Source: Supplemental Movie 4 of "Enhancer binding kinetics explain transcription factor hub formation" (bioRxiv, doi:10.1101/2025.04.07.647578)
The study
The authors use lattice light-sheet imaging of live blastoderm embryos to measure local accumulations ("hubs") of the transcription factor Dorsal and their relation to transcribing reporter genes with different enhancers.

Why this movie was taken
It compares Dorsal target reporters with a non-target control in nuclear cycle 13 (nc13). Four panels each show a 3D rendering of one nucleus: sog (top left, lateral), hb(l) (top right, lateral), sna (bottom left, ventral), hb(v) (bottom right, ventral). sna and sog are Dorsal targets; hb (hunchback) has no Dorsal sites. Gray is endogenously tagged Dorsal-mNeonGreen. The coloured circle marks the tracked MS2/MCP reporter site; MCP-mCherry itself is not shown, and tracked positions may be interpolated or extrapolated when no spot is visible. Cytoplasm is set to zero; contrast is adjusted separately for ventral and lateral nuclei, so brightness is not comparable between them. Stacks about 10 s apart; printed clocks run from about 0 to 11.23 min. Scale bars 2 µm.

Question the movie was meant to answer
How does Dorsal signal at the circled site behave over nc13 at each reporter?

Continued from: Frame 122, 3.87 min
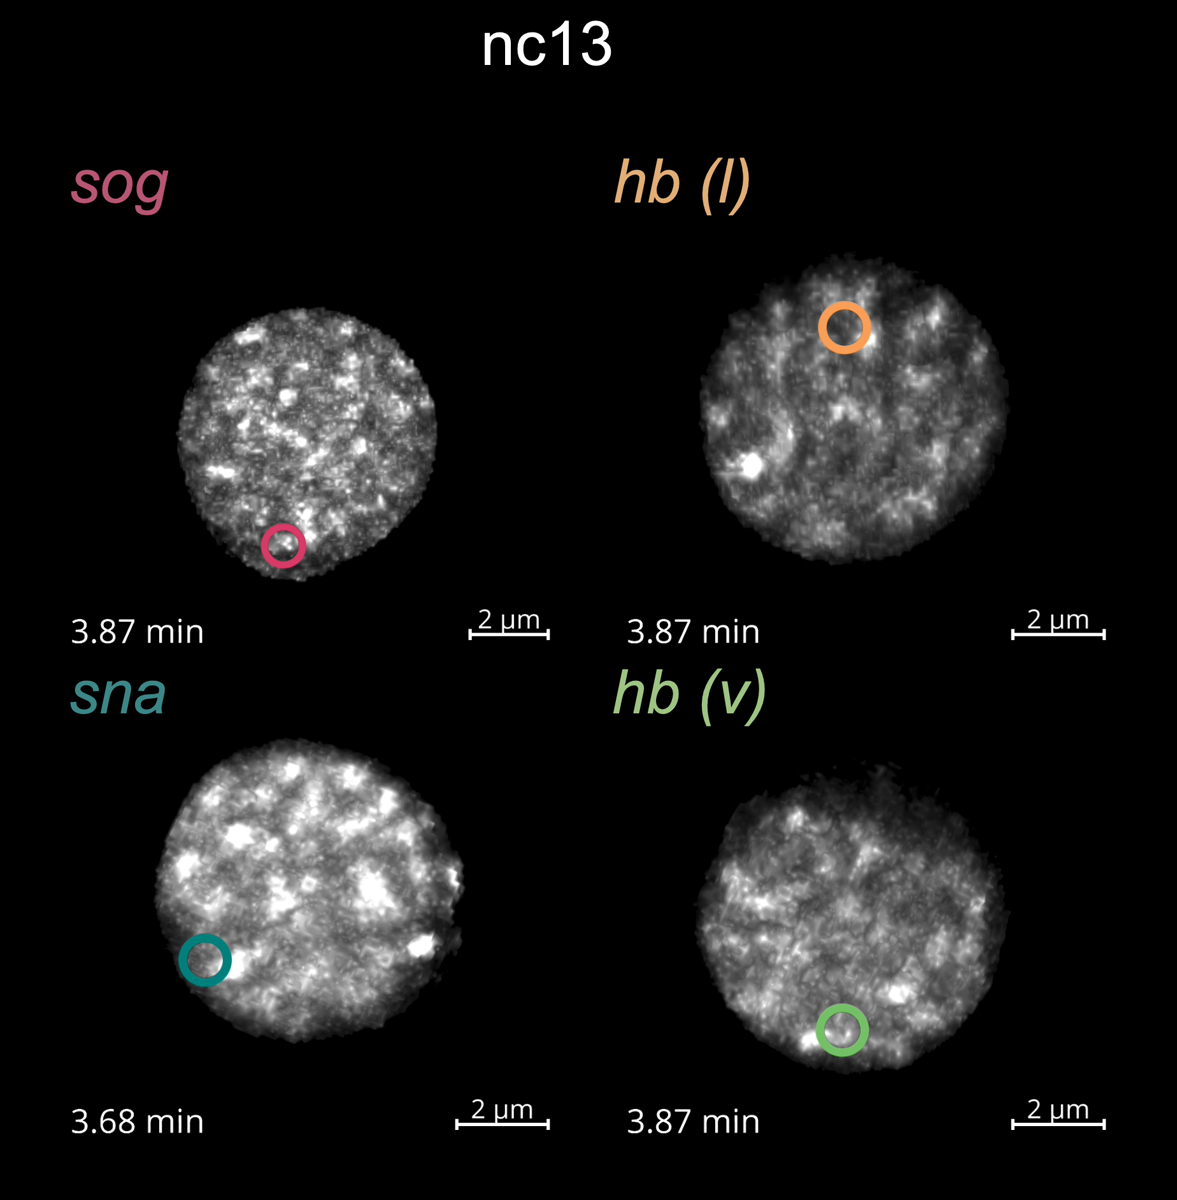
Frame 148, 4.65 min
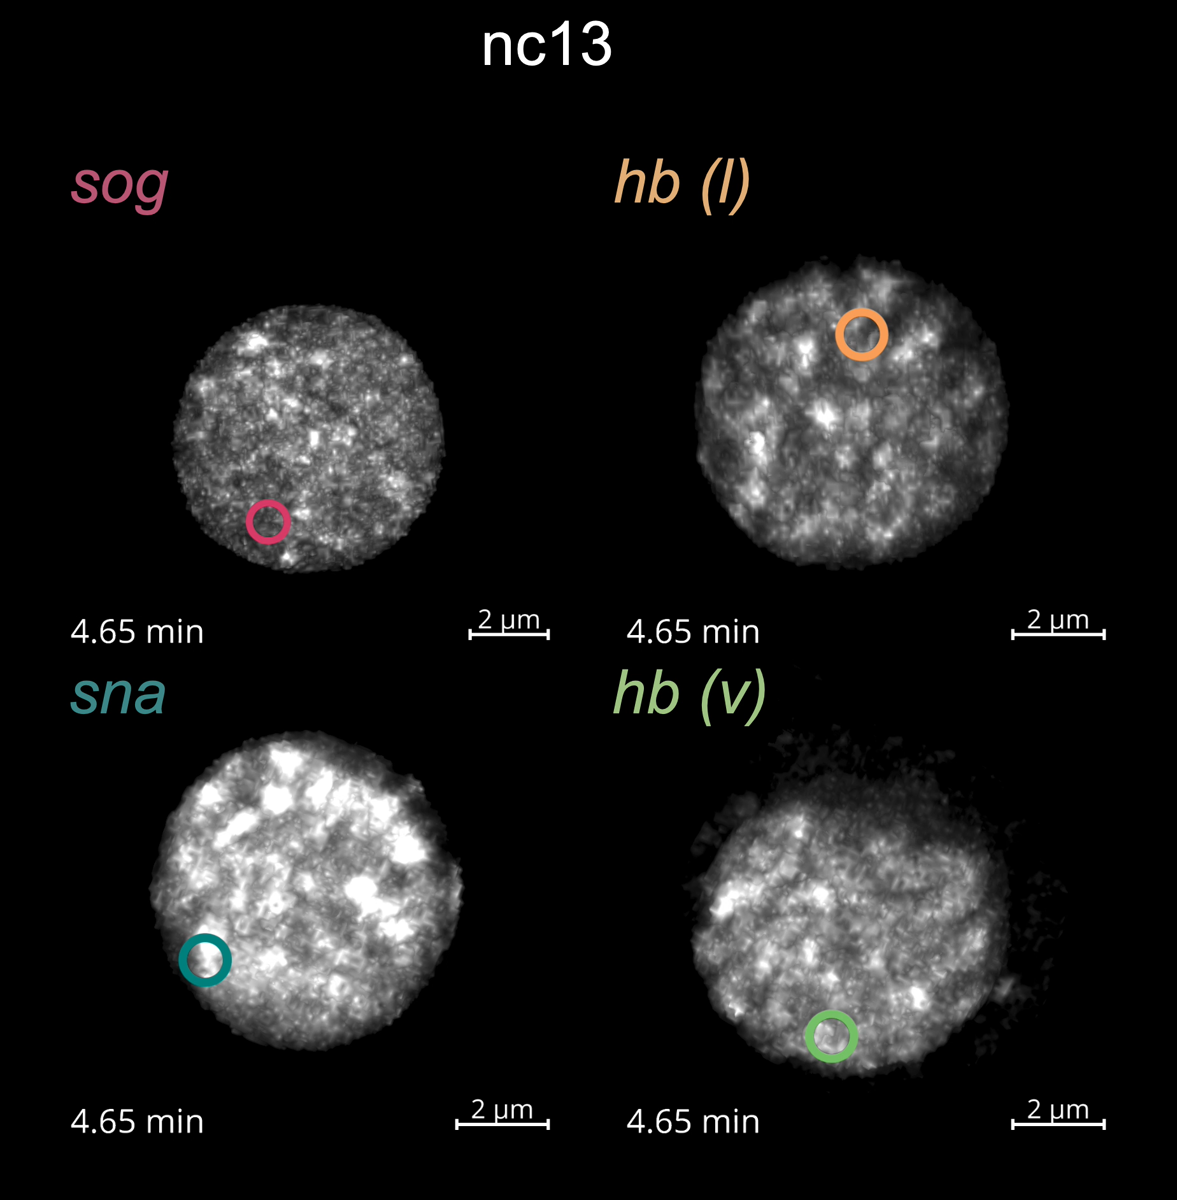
Dorsal accumulates at the *sna* site at the end of this interval. The circle is only dim to moderate from 3.87 to 4.45 min, then encloses a bright patch at 4.65 min, about 1.4 times nucleoplasm equally far from the rim. This could be Dorsal gathering at the *sna* enhancer, but the nucleus is crowded with equally dense patches elsewhere. Its foci look smeared and streaked at 4.45 min, probably from movement during acquisition, so part of the abrupt gain may be recovered sharpness. Persistence in later stacks would strengthen the case for a hub.

The *sog* site loses its cluster. Granules remain in or against the circle through 4.45 min, but its centre is dim by 4.65 min, so that contact lasted tens of seconds at most, consistent with brief binding.

Among the controls, *hb(l)* stays dim while dense patches come and go nearby. The *hb(v)* site, close to its local level at 4.26 min, ends about 1.4-fold enriched, as much as *sna*, so the gain at *sna* is not yet specific to a target. The fragments around the *hb(v)* nucleus probably reflect imperfect segmentation. All four nuclei are still growing, by roughly 0.2 to 0.3 µm in diameter, as expected with continuing import.

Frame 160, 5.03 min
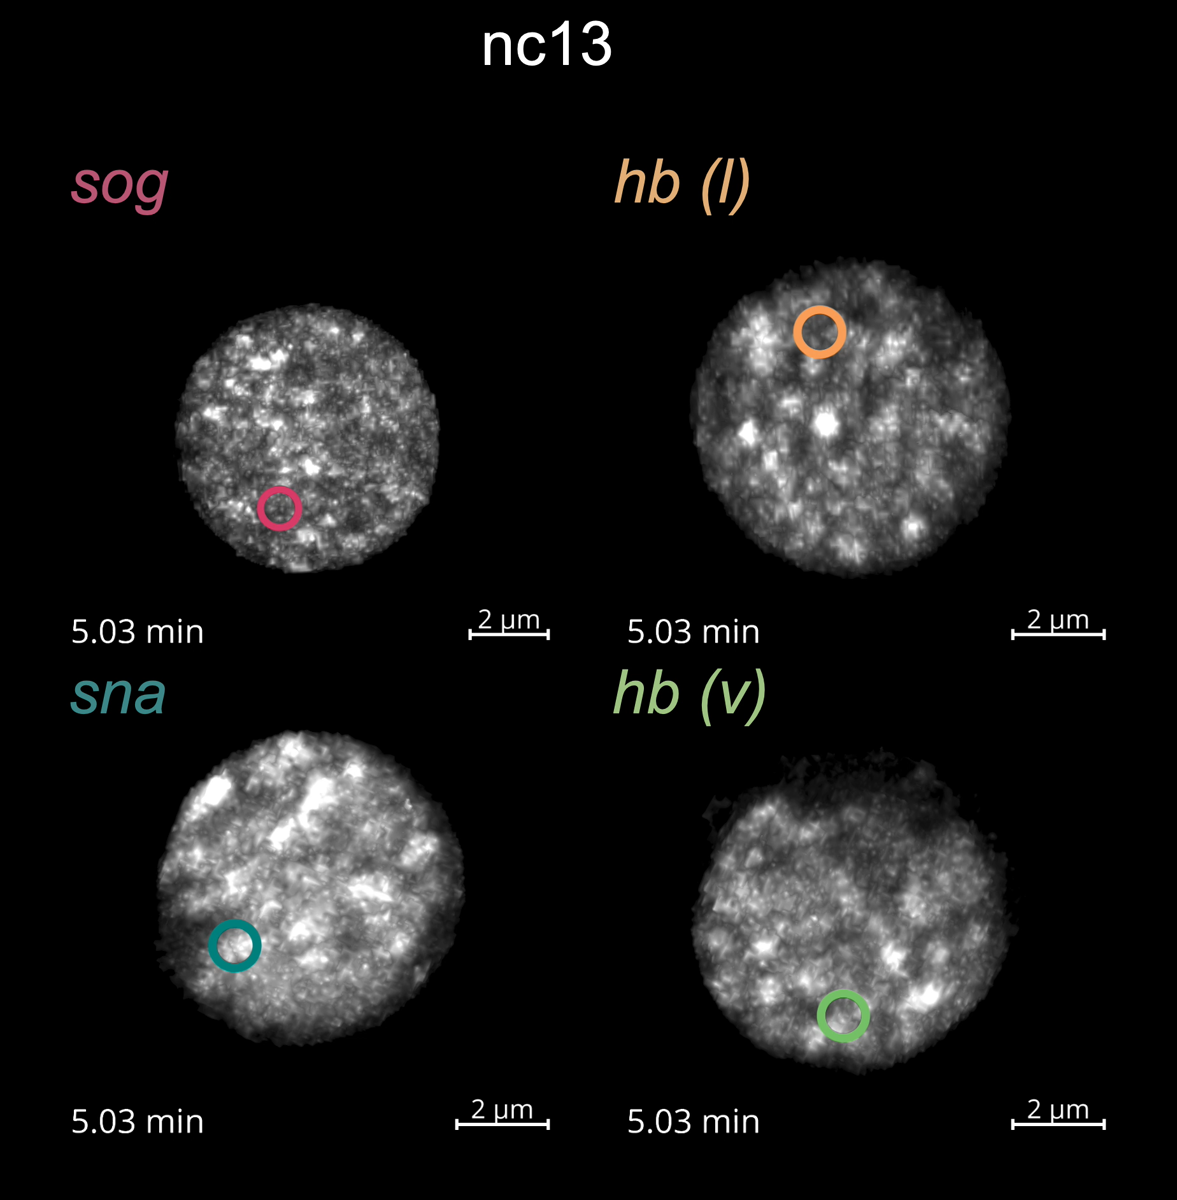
Dorsal stays enriched at the *sna* site, the first accumulation there to last across several consecutive stacks. The site is about as bright at 4.84 and 5.03 min as at 4.65 min, even though the nucleoplasm as a whole is dimmer, and remains 1.2 to 1.3 times its local level. The tracked site meanwhile moves inward from the nuclear rim, and many dense patches elsewhere rearrange. Signal that travels with the locus is what repeated Dorsal binding at the *sna* enhancer would produce, so blur at 4.45 min is now a less complete explanation. About 20 s is still short, though, and equally bright Dorsal lies elsewhere in the nucleus.

The *sog* site remains mostly dim among sharper granules, so its enhancer shows no comparable retention. At *hb(l)*, a small focus appears in the circle at 4.84 min and is gone by 5.03 min, although compact foci stand out elsewhere in that nucleus. The *hb(v)* site holds Dorsal at about 1.3 times its local level through the same stacks, with denser patches beside it. Because this ventral control is as enriched as *sna* for these 20 s, duration and inward movement do not yet separate the target from a favourably placed non-target.

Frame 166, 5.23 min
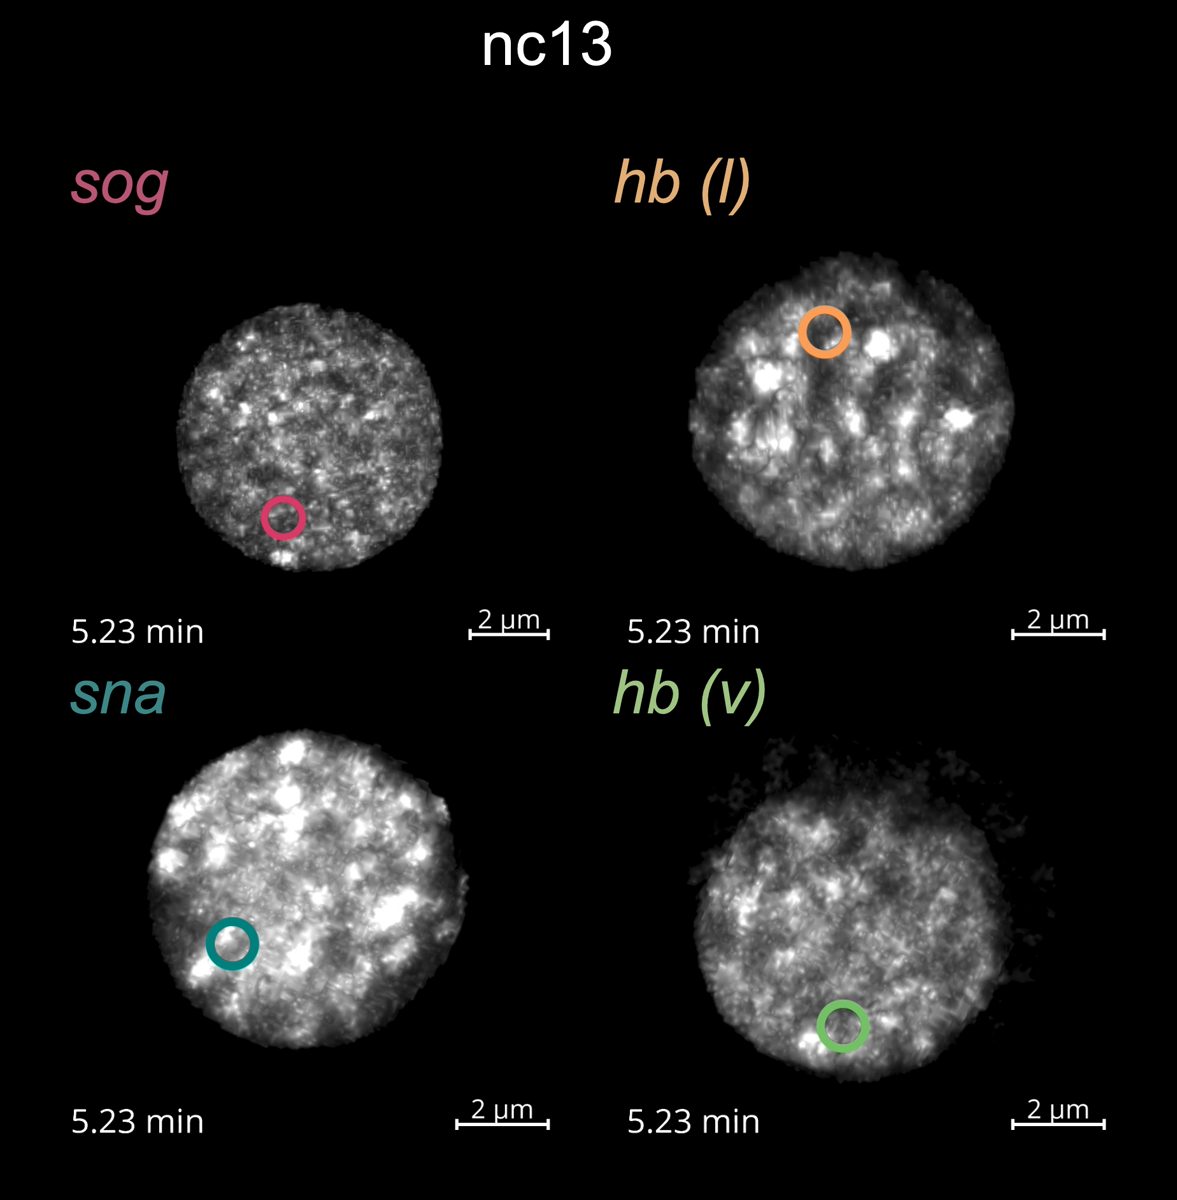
Dorsal at the *sna* site thins but does not vanish. By 5.23 min it is concentrated along one side of the circle, and a brighter patch has appeared just outside, toward the nuclear rim. Either some Dorsal has unbound, or the locus and its dense patch have separated slightly; a small tracking error would look the same. The accumulation has therefore lasted about 35 s while weakening, which fits repeated brief binding but is not yet a stable hub.

Dorsal elsewhere in the *sna* and *hb(l)* nuclei regroups into different foci within this single stack step, too fast for most patches to be followed individually. Nuclear rotation may add to this.

The *sog* site stays dim, and granules across that nucleus lose contrast, so the locus is not singled out. Both controls are dim inside, with dense Dorsal close by: the *hb(v)* site has lost its moderate signal while a bright patch lies against the circle, again showing proximity without retention.

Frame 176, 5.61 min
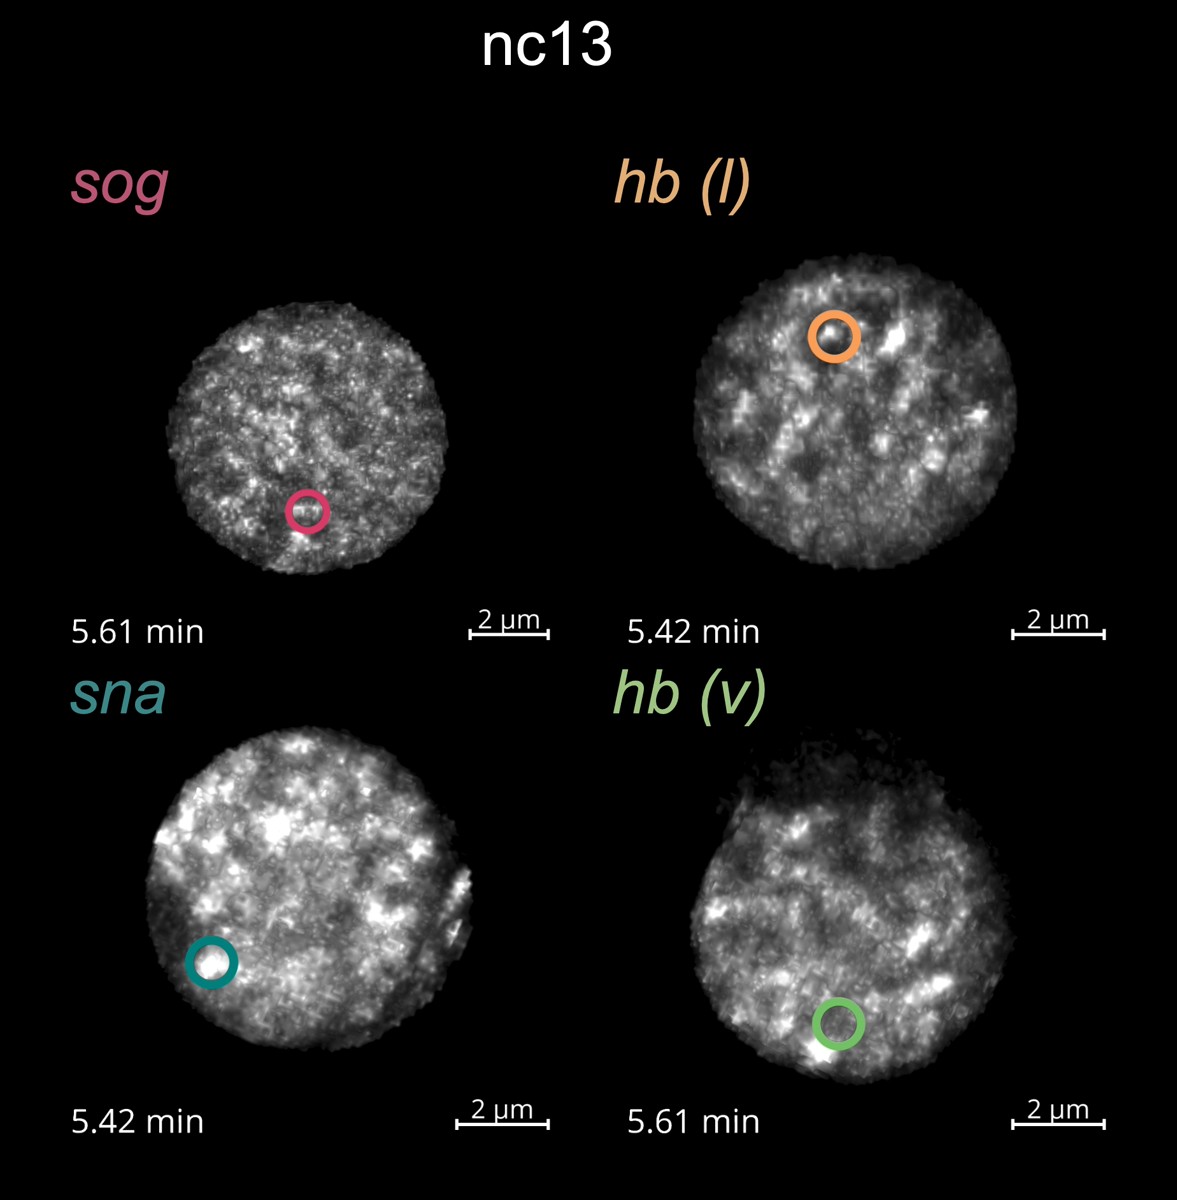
Dense Dorsal returns to the *sna* site: at 5.42 min the circle has shifted toward the nuclear rim and encloses a compact, bright patch, about where the patch just outside it lay one stack earlier. The simplest reading is that locus and patch were briefly separated, or the tracked position was slightly off, so the thinning at 5.23 min need not mean Dorsal unbound. Accumulation in or beside this site now spans about 45 s while many other patches in the nucleus rearrange, which strengthens the case for repeated binding at the *sna* enhancer.

The *sog* site is mostly dim at 5.42 min with a granule at its edge, then holds moderate Dorsal by 5.61 min with a brighter granule touching it, probably another brief contact.

The controls urge caution. A small bright focus enters the *hb(l)* circle at 5.42 min, and a dense patch stays against the *hb(v)* circle through 5.61 min while its interior remains dim to moderate. Dorsal patches can therefore persist for tens of seconds near a non-target too.

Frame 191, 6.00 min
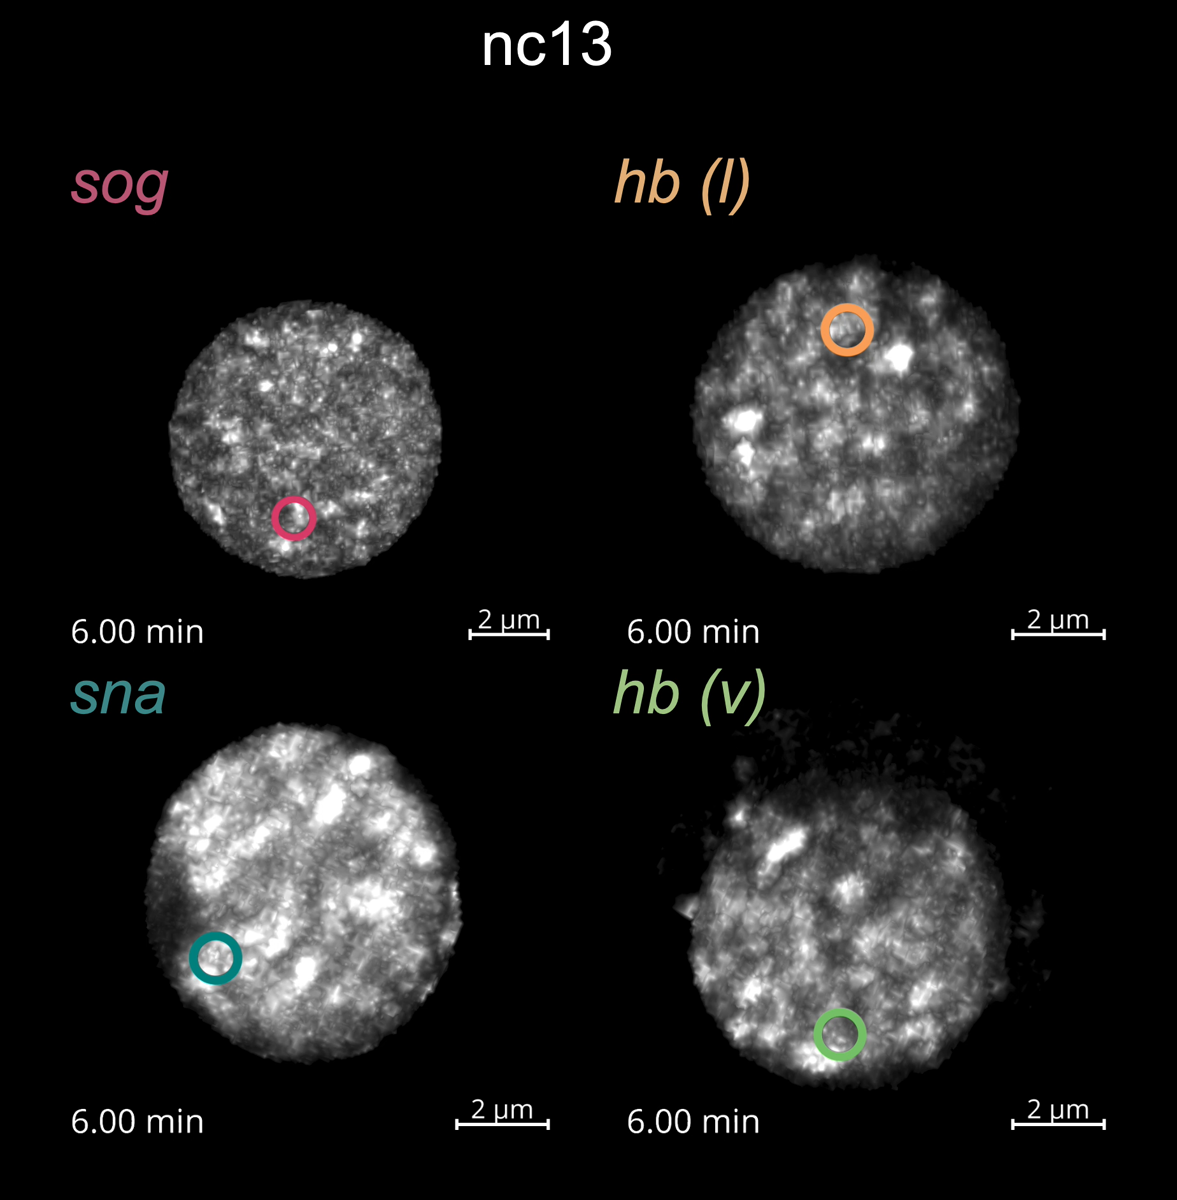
Dorsal stays enriched at the *sna* site but less compactly. The patch seen at 5.42 min weakens at 5.61 min, and by 5.81 and 6.00 min the circle is filled by several granules rather than one patch. The site still averages about 1.2 to 1.3 times nucleoplasm equally far from the rim, so it has loosened without losing its excess. Dorsal has thus been in or beside this locus for about 80 s, at fluctuating strength. Repeated binding and unbinding at the *sna* enhancer would do this, but so would a locus sitting in a generally Dorsal-rich region.

The *sog* enhancer again shows only a brief encounter: its site is dim at 5.81 min, then touches a bright granule at 6.00 min, when granules sharpen across the whole nucleus.

The *hb(l)* site loses its focus by 5.61 min, is near its local level at 5.81 min and then gains granules at 6.00 min, about 1.3-fold, so a lateral non-target also meets Dorsal repeatedly. At *hb(v)*, dense rim Dorsal remains next to a dimmer site. An elongated patch far from that reporter also persists from 5.81 to 6.00 min, so brief persistence alone does not mark a target. Nuclear growth has slowed.

